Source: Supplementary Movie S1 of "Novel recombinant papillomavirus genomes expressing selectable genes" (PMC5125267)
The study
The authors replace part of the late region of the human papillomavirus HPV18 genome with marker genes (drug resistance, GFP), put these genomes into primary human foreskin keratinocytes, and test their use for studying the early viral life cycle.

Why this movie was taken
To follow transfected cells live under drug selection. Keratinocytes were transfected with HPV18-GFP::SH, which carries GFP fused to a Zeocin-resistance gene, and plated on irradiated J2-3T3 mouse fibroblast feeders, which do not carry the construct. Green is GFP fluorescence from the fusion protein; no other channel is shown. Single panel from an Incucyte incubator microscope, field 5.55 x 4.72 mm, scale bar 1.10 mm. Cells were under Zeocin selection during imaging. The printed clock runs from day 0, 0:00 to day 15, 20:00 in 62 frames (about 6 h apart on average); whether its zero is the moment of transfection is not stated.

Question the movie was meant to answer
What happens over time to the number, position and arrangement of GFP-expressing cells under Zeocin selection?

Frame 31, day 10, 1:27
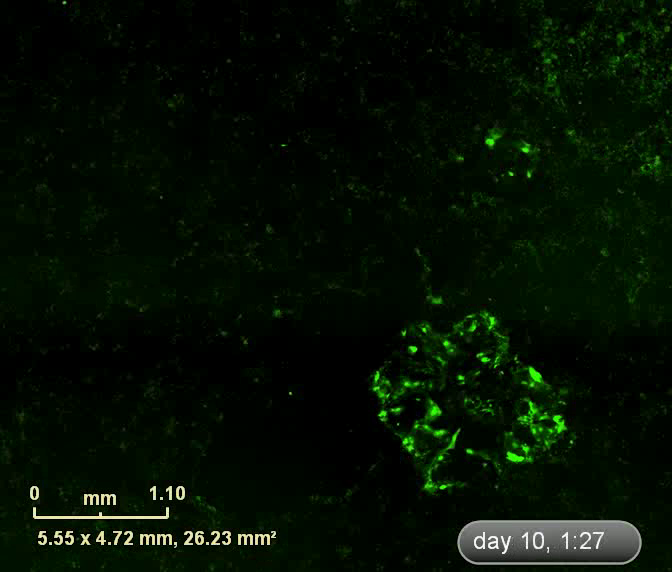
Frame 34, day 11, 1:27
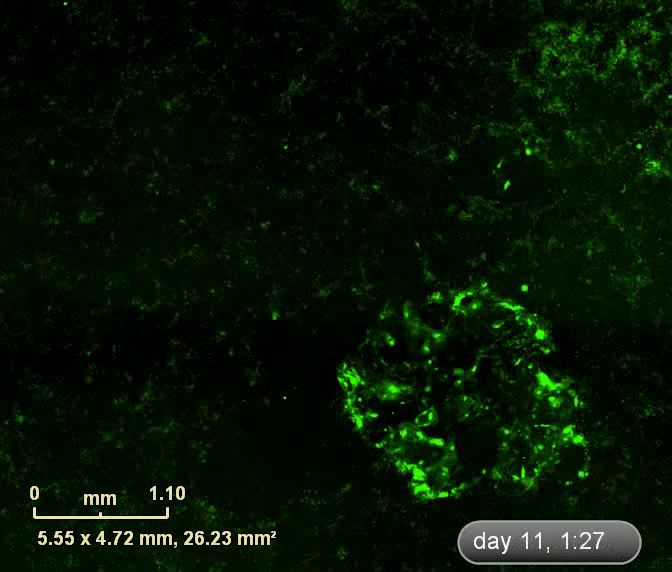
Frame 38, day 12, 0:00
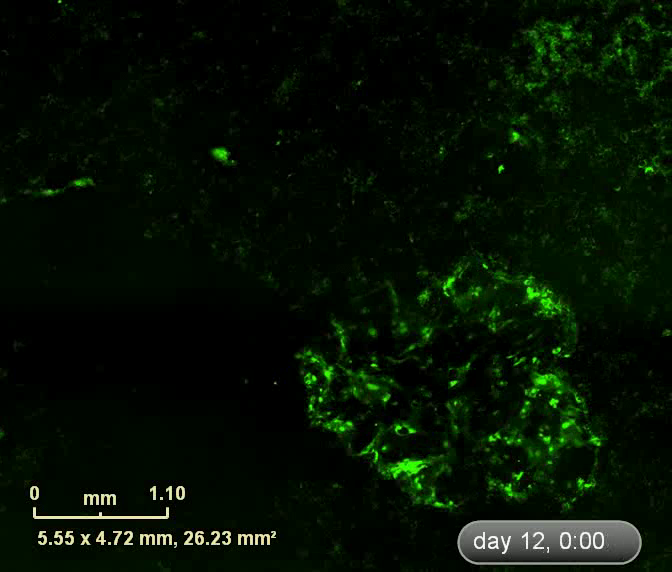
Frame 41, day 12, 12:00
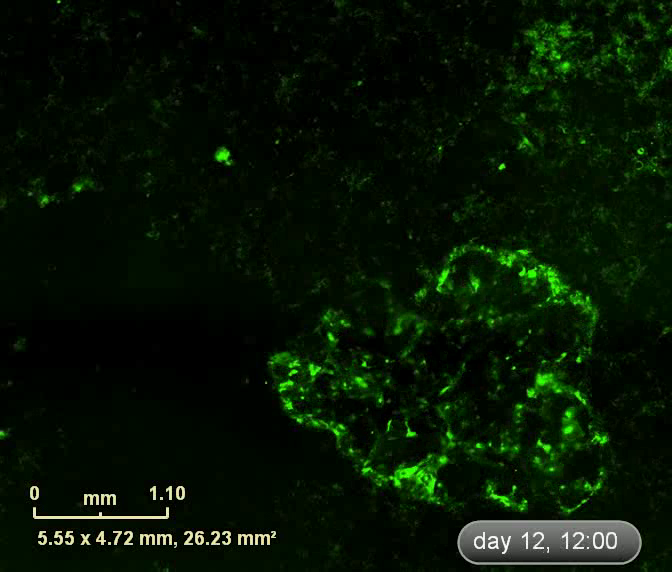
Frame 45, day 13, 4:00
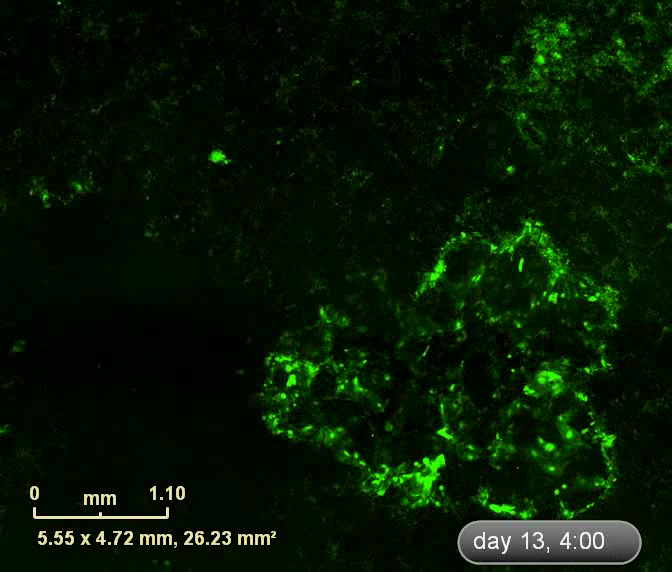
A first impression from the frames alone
A stretched cell frame vanishes and a strand fan recoils as the fast front stalls: possible stress build-up and release. Seen: a bright loop-like outline in the dark pocket at frame 38 becomes an open, angular, wire-like frame at 40-41 and is gone at 42. The nearby lower clump is drawn into a fan of strands at frame 40 and gathers into a dense mass by 41-43. In the same period the cleared-side tip goes from its fastest advance (about 20 µm/h in the notes) to near stall. Inference: rim traction may have loaded the sheet until an interior strand failed or detached, releasing tension. Notes 7 and 8 described these events separately; their timing links them. A similar loop at frames 34-35 may be the same structure, but it was not tracked continuously. Coincidence, death or a focus change remain possible.

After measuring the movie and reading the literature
Colony slows in cycles; no tissue snap seen
In one colony, a bright cell outline collapses as one edge stalls, but the surrounding cells do not measurably spring back, and the slow-down falls within a colony-wide rise and fall in movement that followed all four testable drops in background light, which were probably changes of culture medium.

What is missing comes first: no feeding record, phase contrast, force measurement or HPV-negative colony exists for this movie, and frames are 4 h apart. Causes are therefore untested, and everything below concerns one colony.

The first reader saw a wire-like outline vanish, a strand fan gather into a mass, and a fast tip stall, between days 11.8 and 12.8. All three changes are visible after registration. The outline changes shape in every frame and between 41 and 42 becomes a dim rounded body. The fan becomes a cluster of round bright bodies. The tip slows from 26.8 µm/h (38-39) to 6.2 and then about zero.

If a loaded strand had failed, surrounding cells should be displaced afterwards. Around the structure, one of four ring settings showed inward motion; it vanished with smaller blocks and at larger radii, so it is best read as the collapsing cell itself. One wall point shows a small reversal; the others tested do not reverse together. The fan's bright area grows, though general brightening limits that test. Timing is mixed: the tip peaks before the collapse, the median edge at it. A quick recoil that relaxes within 4 h remains possible.

The slowing is not confined to the tip. Colony speed falls from 9.3 to about 4-5 µm/h over frames 37-49. It begins after a sudden background drop at frame 37. Seven such drops occur, 1.8-2.7 days apart. Four can be tested, and all four are followed by faster motion that then decays (rho -0.90 to -0.96). The rise at frame 37 survives matched 8 h sampling (3.9 to 8.1 µm/h), and the step at frame 50 ranks first of 18 positions. Medium change is the simplest reading of the drops, but it is inferred.

Several results count against this. The front's radial rate decays in only two of four epochs. The colony mask is imperfect, the field moves at two of the drops, and successive values are not independent. The tip speeds up again to 14.5 µm/h at frames 44-46 without any background drop, so the global decay does not fully account for the local stall. An elongated-to-round shape link failed in one of two epochs.

Serum-triggered bursts of keratinocyte movement, with tension that rises then decays, are known. At most, repeated cycles in a fed, growing colony are left as new. The source paper prints this colony in Fig. 3a but reports none of this, nor a feeding schedule.

Verdict: the shape changes and stall are real; stress build-up and release is not supported. Deciding the rest needs logged feeds, phase contrast, 10-15 min imaging and an HPV-negative colony.

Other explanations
A. Stress build-up and release by strand failure (~5%). FOR: median-edge deceleration coincides with the collapse; an inward ring signal of -3.75 µm/h at r = 25 px lies in the lowest 1.2% of 252 same-frame rings. AGAINST: with smaller blocks it is 0.06 (36th percentile), and 0.92 and 1.91 at r = 35 and 45 px (64th, 87th), so 1 of 4 settings shows it. The upper-left wall and the lower-left rim do not reverse over 40-42. The upper-right point moves -9, -2, then +2 px, a small isolated reversal. A fast elastic recoil that relaxes within 4 h cannot be excluded.
B. Local rounding, death or detachment, with an independent tip stall (~20%). FOR: dim round body remains; the tip's stall and re-acceleration differ from the colony trend. AGAINST: fan cells round at the same time.
C. Focus, contrast or compression (~8%). FOR: block artefacts; local HF/LF ratio falls 0.294 to 0.238 at 41-42. AGAINST: debris sharpness 0.554, 0.549, 0.552 (41-43), colony sharpness 0.483, 0.479, 0.491.
D. Crowding or drug slowing (~7%). FOR: slowing. AGAINST: speed rises again at frame 50 in a larger colony.
E. The speed cycle comes from plate handling or imaging, not feeding. FOR: stage offsets of 3-5 px occur near 37 and the field moves at 31 and 50. AGAINST: debris-corrected; similar offsets at 47-49 and 58-60 give no speed rise.

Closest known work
Nearest opened: PMC6131553 (passages): serum re-stimulation of starved confluent HaCaT sheets causes a transient sheet-wide burst, 37 µm/h at 8-16 h. Same: burst and decay. Differs: known stimulus, starved, confluent, faster. 
PMC9371707 (passages): serum raises traction and tension in 10-30 min, decaying >20 h during motion; forces measured, no strand failure. 
PMC6904747 (passages): optical-flow speed of keratinocyte colonies on 3T3 feeders, medium every 4 days, 2-DG slows them; no post-feed decay in the passages. 
PMC11525174 (passages): rupture of stretched MDCK monolayers. 
PMC10392064 and PMC3167843 (search abstracts only): EGF/EGFR control of oral keratinocyte motility; sheet retraction after denudation.
Left as new: at most, repeated cycles in one unstarved, growing HPV18-GFP::SH colony on feeders, with feeding itself undocumented.

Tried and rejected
Recoil: ring test with same-frame null, 1 of 4 settings positive, attributed to the structure itself. Clump contraction: bright area grows, but brightness confounds. Focus loss: debris and colony sharpness flat. Interval length as cause of decay: decay survives 8 h subsampling. Elongation tracking speed: opposite in two epochs, rejected. Loose mask: repeated with a tighter one, same decay. Early epochs 5-24 and reset-crossing intervals: too sparse or disturbed debris, not used. The debris control in a check shows no decline (rho +0.24 and +0.75 in epochs 37 and 50), but it has noise of 0.6-6.6 µm/h and so is a weak noise floor. Positive case: the method detects the visible tip advance, about -12 µm/h at 38-40.

